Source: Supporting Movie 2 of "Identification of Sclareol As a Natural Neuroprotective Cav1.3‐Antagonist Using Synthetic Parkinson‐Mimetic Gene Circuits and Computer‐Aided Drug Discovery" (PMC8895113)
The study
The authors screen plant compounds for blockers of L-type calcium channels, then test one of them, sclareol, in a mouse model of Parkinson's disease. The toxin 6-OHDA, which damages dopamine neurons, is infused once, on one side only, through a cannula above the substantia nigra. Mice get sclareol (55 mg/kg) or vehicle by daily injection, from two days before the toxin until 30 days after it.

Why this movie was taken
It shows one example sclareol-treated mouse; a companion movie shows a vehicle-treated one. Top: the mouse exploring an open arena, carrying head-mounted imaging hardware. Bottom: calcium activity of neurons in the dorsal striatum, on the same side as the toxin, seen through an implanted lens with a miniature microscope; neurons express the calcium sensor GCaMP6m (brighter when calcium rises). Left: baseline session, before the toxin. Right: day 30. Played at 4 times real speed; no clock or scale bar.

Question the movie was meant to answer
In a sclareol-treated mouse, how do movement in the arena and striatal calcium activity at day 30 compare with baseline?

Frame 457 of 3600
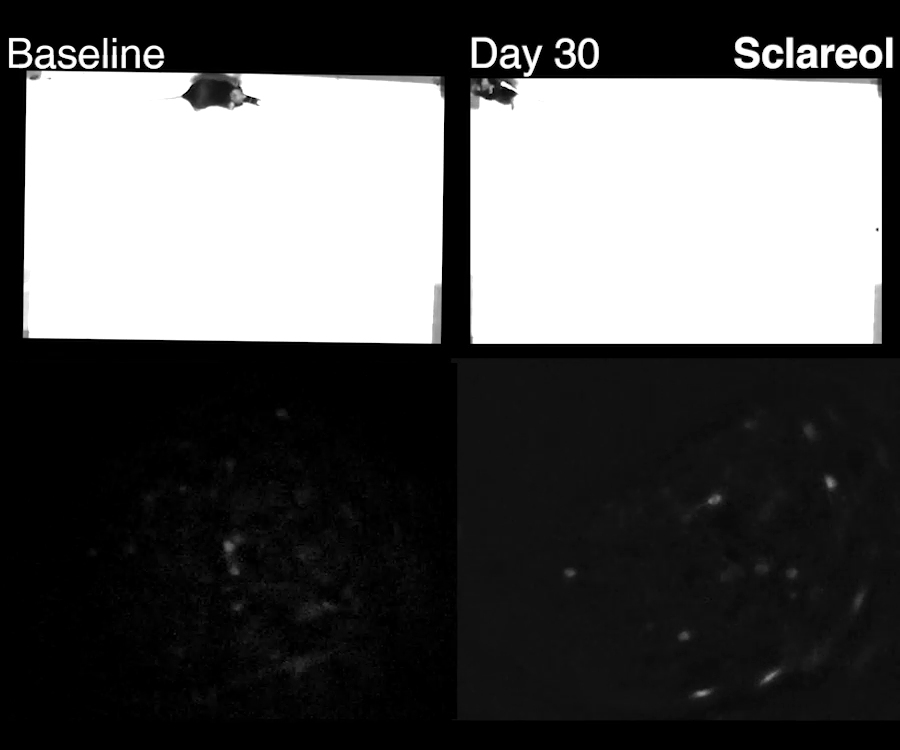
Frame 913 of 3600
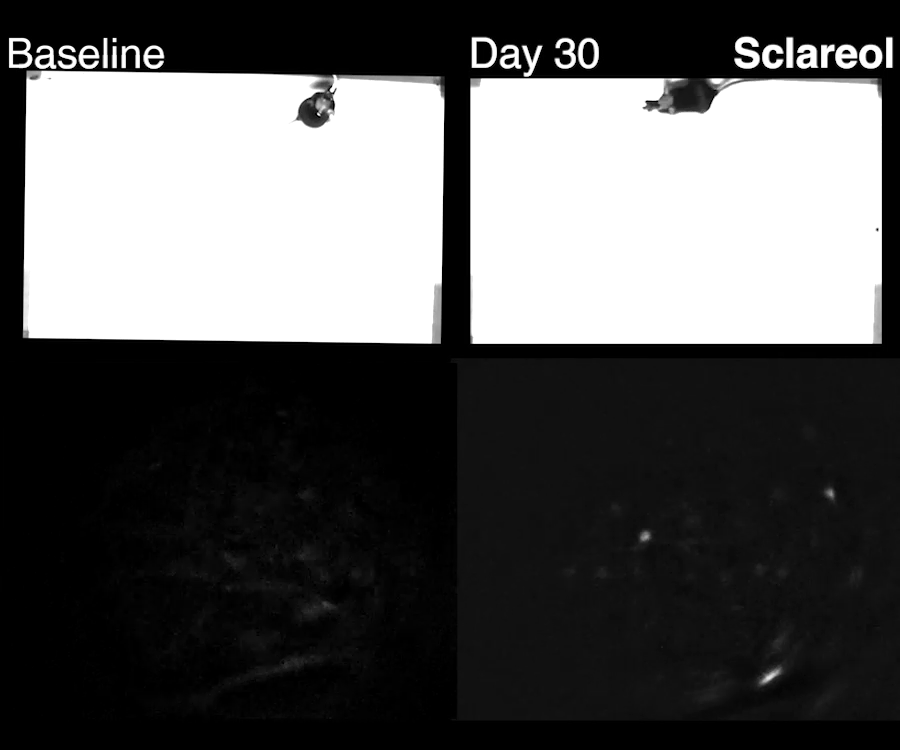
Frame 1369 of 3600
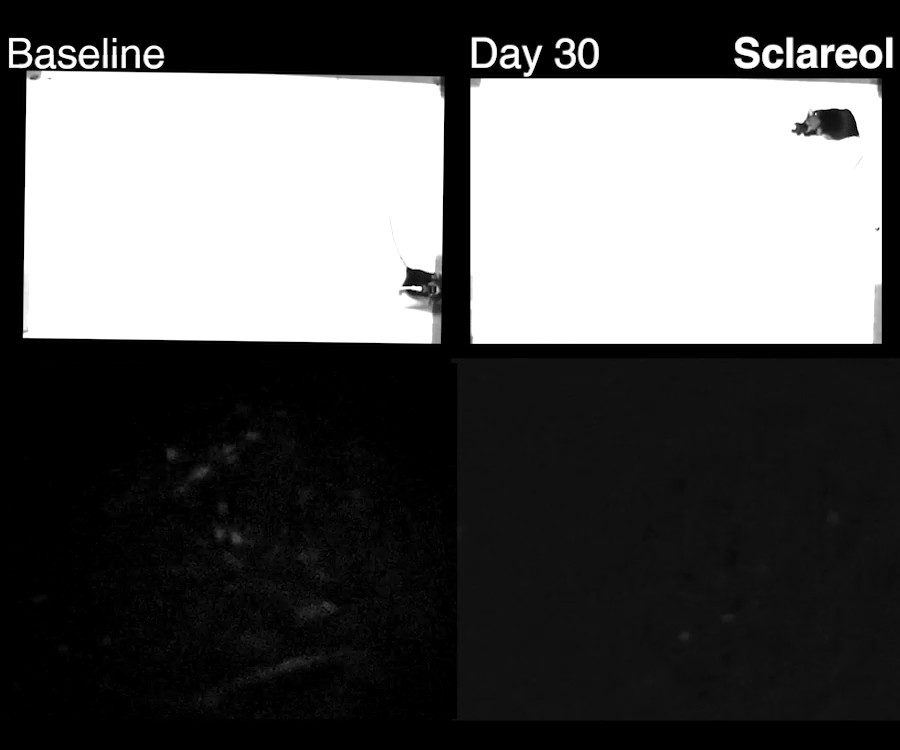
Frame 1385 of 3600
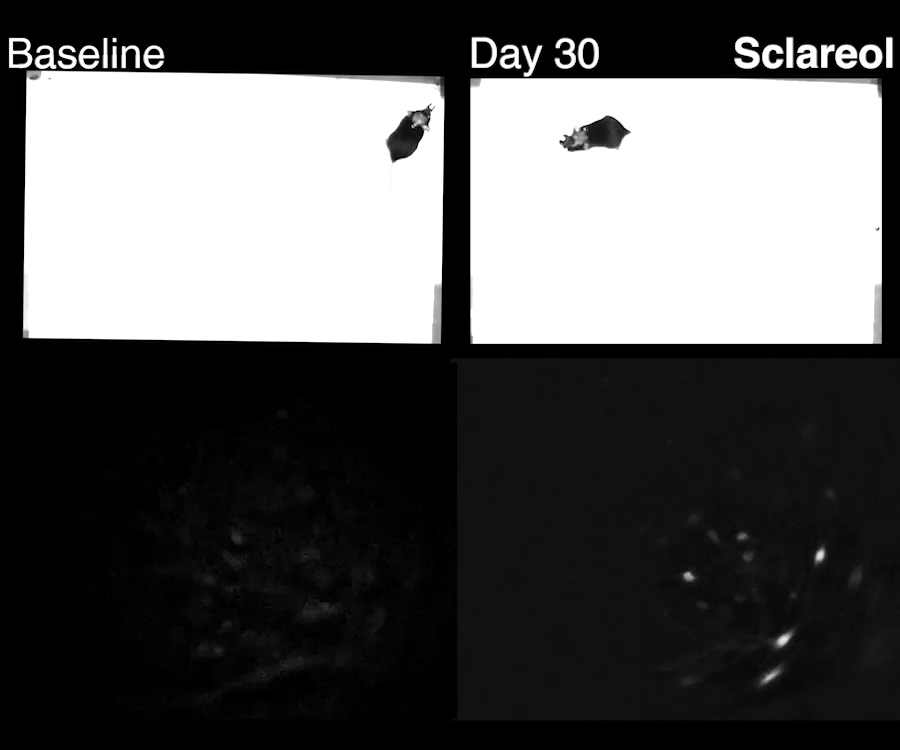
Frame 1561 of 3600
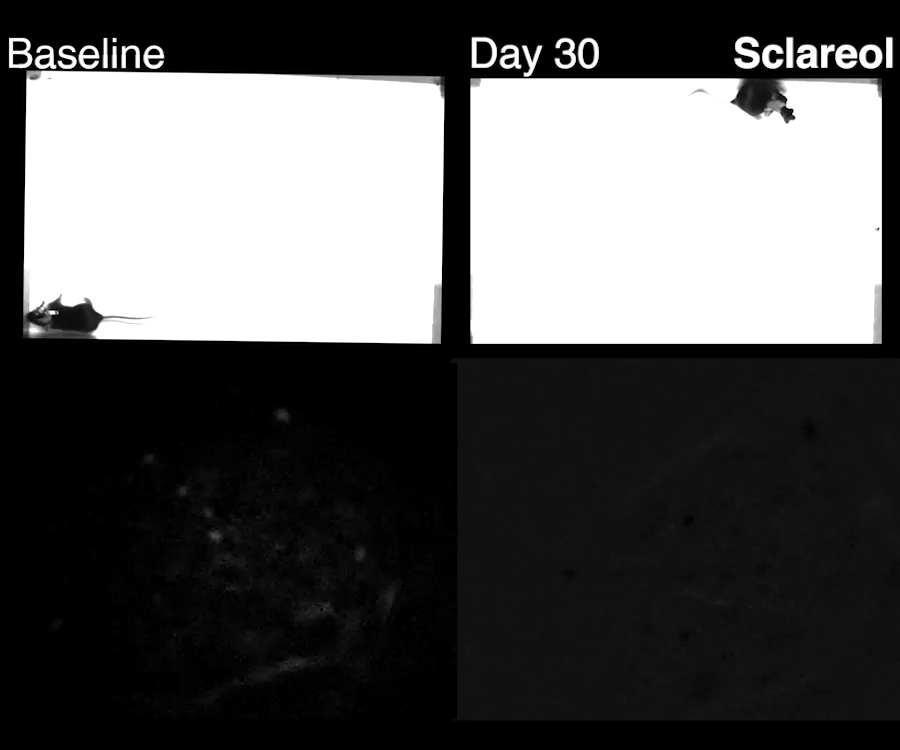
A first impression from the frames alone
Similar large ensembles accompany probable rears in opposite corners. At 1027 and 1129 the day 30 mouse is foreshortened against the wall in opposite far corners, and a large group is lit each time. Several bright sites appear to coincide, including an upper central cell, an outer flank cell, a central cell and a lower cell. Shared recruitment in mirror-image places would point to an ensemble for the action (rearing or wall contact) rather than place or turn direction. The notes counted these bursts but did not compare membership across corners. Field displacement during head elevation could move or refocus the same set of cells and mimic a special ensemble.

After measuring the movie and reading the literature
Some striatal cells favour probable rears
In one sclareol-treated mouse 30 days after the toxin, partly the same striatal cells flashed at 11 moments when it seemed to rear against a wall, in all four quarters of the arena, and these cells were less often shared with its other activity bursts.

The first reader saw large groups of striatal cells light up at frames 1027 and 1129, with the mouse foreshortened in opposite far corners, and thought several cells coincided. They do: of 25 and 22 rising cells, 8 are shared, about twice chance (p=0.011, uncorrected), including the four positions named. Most members differ, and this pair alone is weak evidence.

Tests that the claim needs but that could not be made come first. The rears are not confirmed by a side camera or accelerometer, turn direction was not scored, and the vehicle movie shows almost no clear rears.

The case rests on 11 rear-like postures taken from the arena video by a shrunken silhouette over a wall. The crops showed burst size, so picking was not fully blind; keeping the two rejected dips lowers AUC from 0.98 to 0.93, and one of them, 1531, has no burst at all. The 11 average about 22 cells against a session mean of 8.5. They share members more than they do with loosely size-matched bursts (Jaccard 0.23 against 0.10), and nearly as much across quarters of the arena (0.18) as within one (0.21), while other bursts in the same quarter do not match (-0.06). A template from other quarters separates 11 rears from 55 bursts with AUC 0.98, and slow bursts are separated too. Cells picked on half the rears recur in 8 of 11 held-out rears, against 2.7% of other times. So a place code is unlikely.

Several measurements weaken the reading. Three rears score low (0.20-0.24), and four other bursts score above them, some with the head at the wall, so upright wall contact may be the real trigger. The reader's frame 889 fits poorly. Three rears have unusually dark surrounds, and 1027 is displaced 0.49 px, more than the usual 0.2. Spot size is unchanged (ratio 0.98 in 42 cells), so refocus is unlikely but not excluded.

At baseline the same mouse shows it more weakly: AUC 0.85, but 0.69 against slow bursts, and no larger bursts at rears (p=0.13). That may be biology or poorer contrast.

The paper's Figures 4 and 5 and the searched supplement report movement, event rate and redundancy, not rears. Striatal action ensembles are known; the nearest paper opened, PMC11057506, reports low reliability per action. What remains new is one instance, seen in one mouse, with cause, drug and lesion untested.

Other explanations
1. Displacement or refocus at head elevation (about 8%). For: 415, 625 and 1027 have dark surrounds over 3-8% of pixels against 0.2% in other bursts; median displacement at 1027 is 0.49 px against a mean of about 0.2 in others, and spread reaches 1.05 px. Against: displacement is <=0.5 px at all 11; spot area of the same 42 cells is 0.98 of that at other times. An axial shift is not excluded.
2. Burst size alone (<5%): Jaccard 0.23 against 0.10 with loose matching.
3. Corner or place (<3%): same-quarter other bursts -0.06, different-quarter rears 0.18.
4. Stopping, speed or turn direction (about 7%): 31 slow bursts are separated, but the speed window includes the approach, and turn direction was not measured.
5. Wall contact without elevation (about 25%): 865, 883, 1855 and 3295 score 0.29-0.40, some with head to the wall.
6. Slow drift of active cells (<2%): near pairs excluded; no rotation of label order reached the observed value.

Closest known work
Nearest opened: PMC11057506, microendoscopic imaging of striatal neurons in freely moving mice. Same: subsets respond to self-initiated actions. Differs: even positively modulated cells fire in about 7% of movement onsets, with similar results for turns and grooming; no rear analysis in the passages read.
Also opened: PMC11418934, 6-OHDA mice, distinct ensembles for distinct dyskinetic behaviours; head-up/rearing posture is a clustering feature. Differs: nearly complete lesion, L-DOPA, motion sensors.
What is left as new: only this instance, a corner-independent set at 11 probable rears in one sclareol-treated mouse.
Not opened: PMC5584673 (Klaus 2017; title seen; not openable); PMC6026065 (tried as Markowitz 2018) and PMC6526726 (Parker 2018), not openable, leads from memory. PMC11185645 and PMC12713657, abstract openings only: the first says action-specific striatal ensembles are well documented, the second that recent studies suggest encoding of specific movements.

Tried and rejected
Silhouette area against burst size over all frames: r=0.20 at zero lag, as cable splits and turns also change area. Vehicle movie: no usable rears by area or hull. Baseline with a low absolute threshold called too many cells active; redone with per-cell noise scaling: strict rears AUC 0.85 against all bursts, 0.69 against slow; bursts at rears not larger (p=0.13; wide list p=0.14). Not done: cross-day cell matching, turn direction, recomputing redundancy, fully blind posture scoring.

